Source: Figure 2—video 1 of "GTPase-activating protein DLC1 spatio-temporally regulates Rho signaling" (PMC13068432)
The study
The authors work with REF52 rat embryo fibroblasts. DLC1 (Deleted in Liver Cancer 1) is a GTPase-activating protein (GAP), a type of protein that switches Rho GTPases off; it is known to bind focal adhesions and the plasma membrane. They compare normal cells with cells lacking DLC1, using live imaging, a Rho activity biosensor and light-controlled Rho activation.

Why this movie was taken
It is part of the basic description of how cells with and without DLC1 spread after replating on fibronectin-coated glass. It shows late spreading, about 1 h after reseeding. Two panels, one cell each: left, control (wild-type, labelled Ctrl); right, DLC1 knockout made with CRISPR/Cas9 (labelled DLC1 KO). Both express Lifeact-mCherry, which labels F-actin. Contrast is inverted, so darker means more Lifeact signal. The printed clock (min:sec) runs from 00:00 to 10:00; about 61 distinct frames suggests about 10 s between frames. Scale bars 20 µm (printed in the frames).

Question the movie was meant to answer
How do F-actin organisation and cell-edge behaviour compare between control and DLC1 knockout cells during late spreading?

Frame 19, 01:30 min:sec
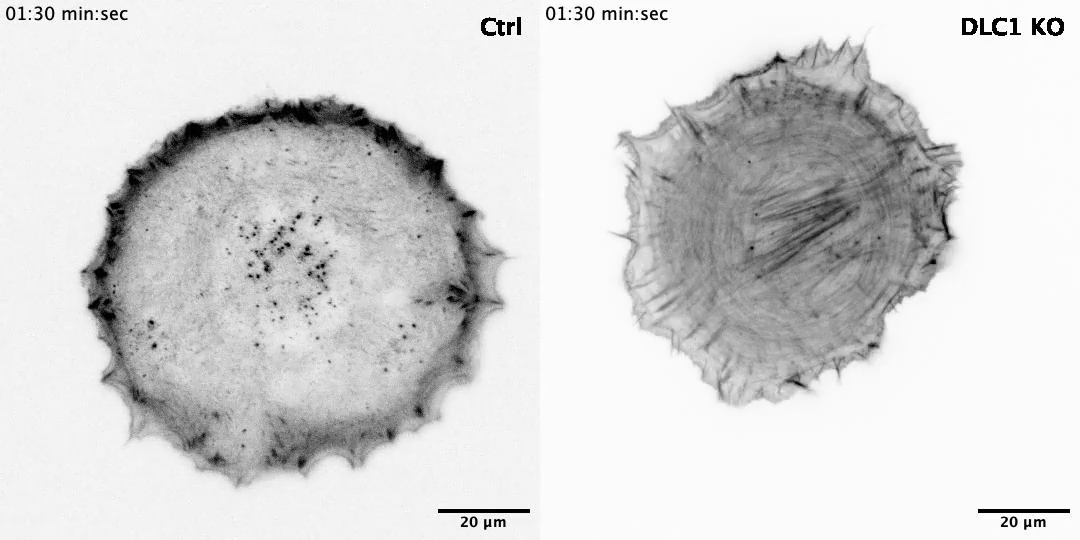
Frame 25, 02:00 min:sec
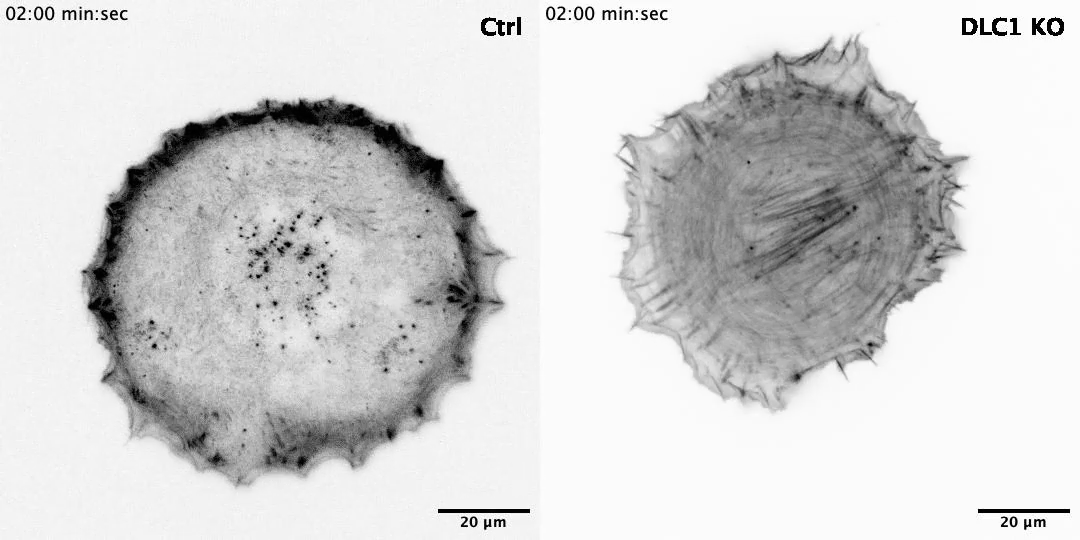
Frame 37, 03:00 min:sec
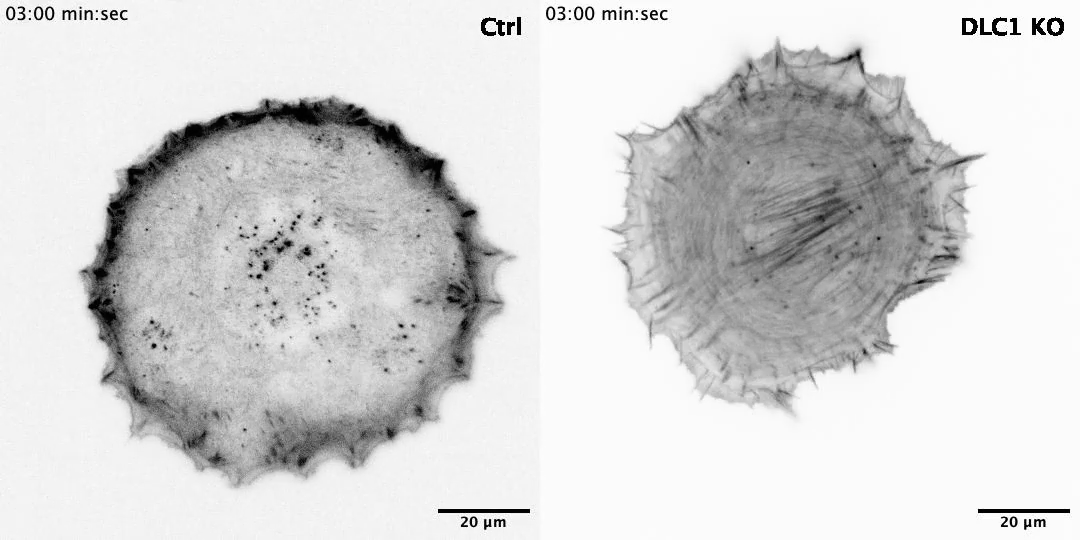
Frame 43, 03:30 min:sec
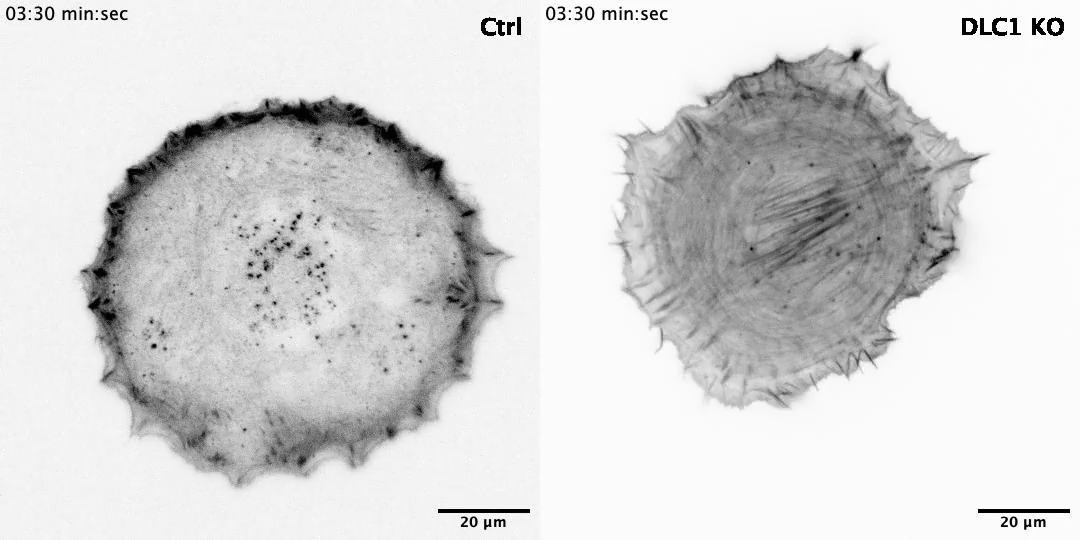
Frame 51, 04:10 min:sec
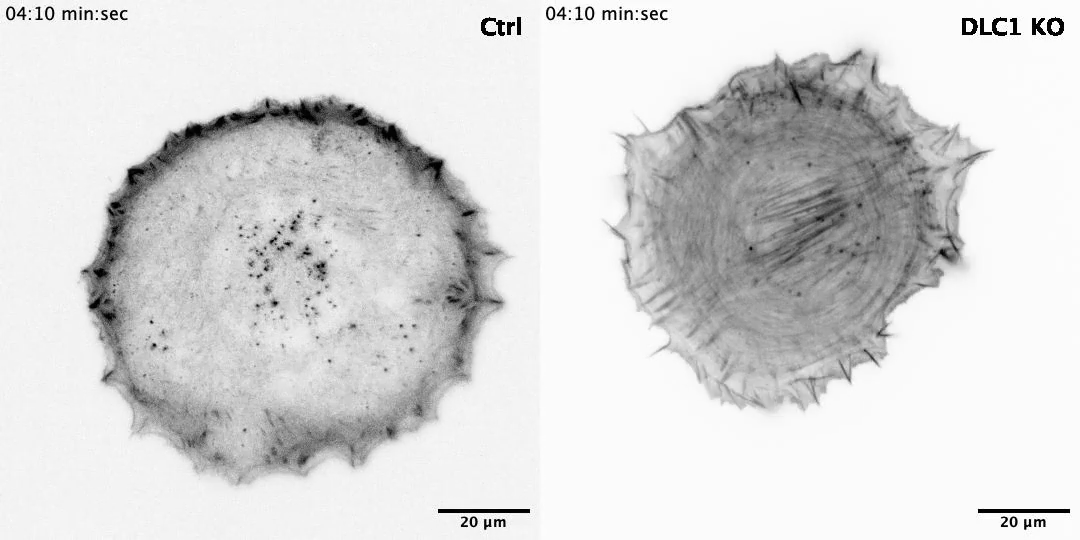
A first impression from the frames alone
Distant rim sites often become actin-dense together, hinting at cell-wide collapse episodes. Seen in frames: actin-dense folds are present at both sites around 01:30, 03:40-04:00, 06:00-06:10 and 09:30-10:00, and both sites are mostly pale and open around 02:00-02:50, 04:30-05:00 and 07:20-08:10. At 05:40 a lower-flank spike also shortens in the same 10 s as the corner recoil. There are counterexamples: at 05:20 and 05:50 one site is dense while the other is splayed or opening, and at 08:50-09:00 mainly the lobe is dense. The notes treated the edge stretches as out of step. Inference: local folding may be loosely entrained by a cell-wide variable such as membrane tension, pressure or pulses of Rho/myosin, with a spacing of a few minutes. Chance overlap of frequent local events is a real alternative.

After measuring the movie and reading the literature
No clear whole-cell collapse behind matching edge folds
In one filmed cell lacking the Rho brake DLC1, two far-apart stretches of edge were clearly dense with actin together in two of four claimed episodes, but so good a match is common among time-shifted stretches of the same edge, and the edge does not move in and out as a whole.

What is missing comes first. One highly dynamic knockout cell was filmed for ten minutes, with about four events, no tension or fast Rho probe, and no inhibitor. The cause of any shared rhythm is therefore untested.

A fibroblast spreading without DLC1, a brake on Rho, keeps throwing out and folding back its thin margin. The first reader saw the top lobe and right flank go dark with actin together and suspected whole-cell collapse episodes.

Two of the four claimed joint episodes are clear: 03:40-04:00 and 09:30-10:00. At 01:30 the lobe has only a thin cord, and at 06:00-06:10 only one knot. The pair's density correlates at about 0.24-0.58 over the full record, and edge velocity agrees for most but not all window choices.

A cell-wide collapse should move the whole margin. It does not: edge velocities of distant sectors average slightly below zero, and opposite sides give 0.003. Only two to four of nine rim blocks are dense at the claimed times, against 2.6 on average. Changing the compared windows by 20 degrees flips the pair's correlation from +0.55 to -0.57. The pair was chosen because it matched. In time-shifted data the best far pair does as well or better in 72 % of shifts for actin, 88 % for velocity and 36 % for both together.

Some measurements go the other way. Opposite sides of the rim share a weak, slow actin correlation of 0.03-0.13, which exceeds some nulls but not others and is not fully removed by correcting for interior brightness. The mean rim density peaks at three of the claimed times, although its variance is ordinary. The named pair beats every shift if selection is ignored. The synchrony test reliably finds a common pulse of 0.7 standard deviations but mostly misses one of 0.3. A weak shared component therefore remains possible.

The second knockout cell shows no synchrony (0 of 1), but its margin is quiet. In the control, the whole panel brightens and dims about every four minutes, background included, so its rim falsely appears synchronous.

The paper shows wider edge cycles and one flank kymograph of this same cell, not coordination between sites. Patchy late-spreading margins are already mapped in fibroblasts (PMC2581916).

Best reading, for this cell only: mostly local folding whose overlap at the two named sites needs no whole-cell driver. Chance overlap is inferred, not proved.

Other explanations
Selective link between these two stretches (about 12 %). For: r about 0.5 in density and velocity; density best correlated with the flank 20-30 s after the lobe. Against: no better than the best pair in shifted data; about four events; no repeat.

Cell-wide tension, pressure or Rho/myosin pulses (about 8 %). For: the weak opposite-side density correlation and rim-mean peak times; long-range coupling exists in other cell types. Against: no edge-velocity counterpart, sign reversal of neighbouring windows, only 2-4 of 9 blocks dense at the claimed times. A common component below about 0.5 SD is not excluded.

Brightness, focus or display (about 10 % as main source). For: the control panel brightens and dims as a whole about every 4 min (interior 48-62-45-55-43; background tracks it, r 0.89), making its rim look synchronous (0.92 raw, 0.005 after division; mean-intensity measure still 0.27, p<0.001). KO interior brightness also drifts and wobbles (126 to about 101). Against: KO and control wobble are not aligned (r 0.16); the KO folds are visible structures; regression on interior brightness lowers but does not abolish the opposite-side correlation.

Stage jitter: would move sites ~110 deg apart in opposite radial senses (inference), so does not explain the pair.

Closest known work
Nearest, PMC2581916 (opened, passages): whole-periphery velocity maps of spreading fibroblasts; late spreading mixes periodic contraction, quiescence, ruffles and large retractions in different rim regions. Same: patchy late-spreading rim. Differs: ~18 s contractions, spatial correlation to ~30 µm, lateral propagation, no DLC1 loss. What would be left as new is distant synchrony after DLC1 loss, which is not established here.
PMC13279283 (opened, passages): long-range Rac-to-Rho activation through membrane tension in neutrophil-like and T cells; opposite programmes at opposite poles, optogenetic.
PMC4766498 (opened, passages): REF52 1 h after seeding, low net protrusion; PDGF/Y-27632-driven states; nothing found on spontaneous distant synchrony.
PMC4900667 (abstract only): membrane tension as long-range inhibitor of actin assembly.
PMC7710677 (abstract only): local Rho/GEF-H1 contraction pulses.

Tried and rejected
All-pair sector correlation on density, mean intensity and velocity; circular-shift, common-shift and phase surrogates; four detrendings; two truncations; raw, core-divided and core-regressed signals; injected pulses; best-pair selection null; rim-mean variance and dense-fraction tests. Control rim synchrony rejected as evidence because it follows whole-panel brightness (origin not established). RhoA ratio in fig3-video1, approximately decoded from the colour map: KO rim-minus-mean far r 0.041 (null 95 % 0.046, p 0.07), raw 0.125 (p<0.001); control raw 0.258 (p<0.001). Larger in control, so not evidence for a KO-specific rhythm. The first KO actin test there failed because the cell touches the panel border; redone on valid sectors.

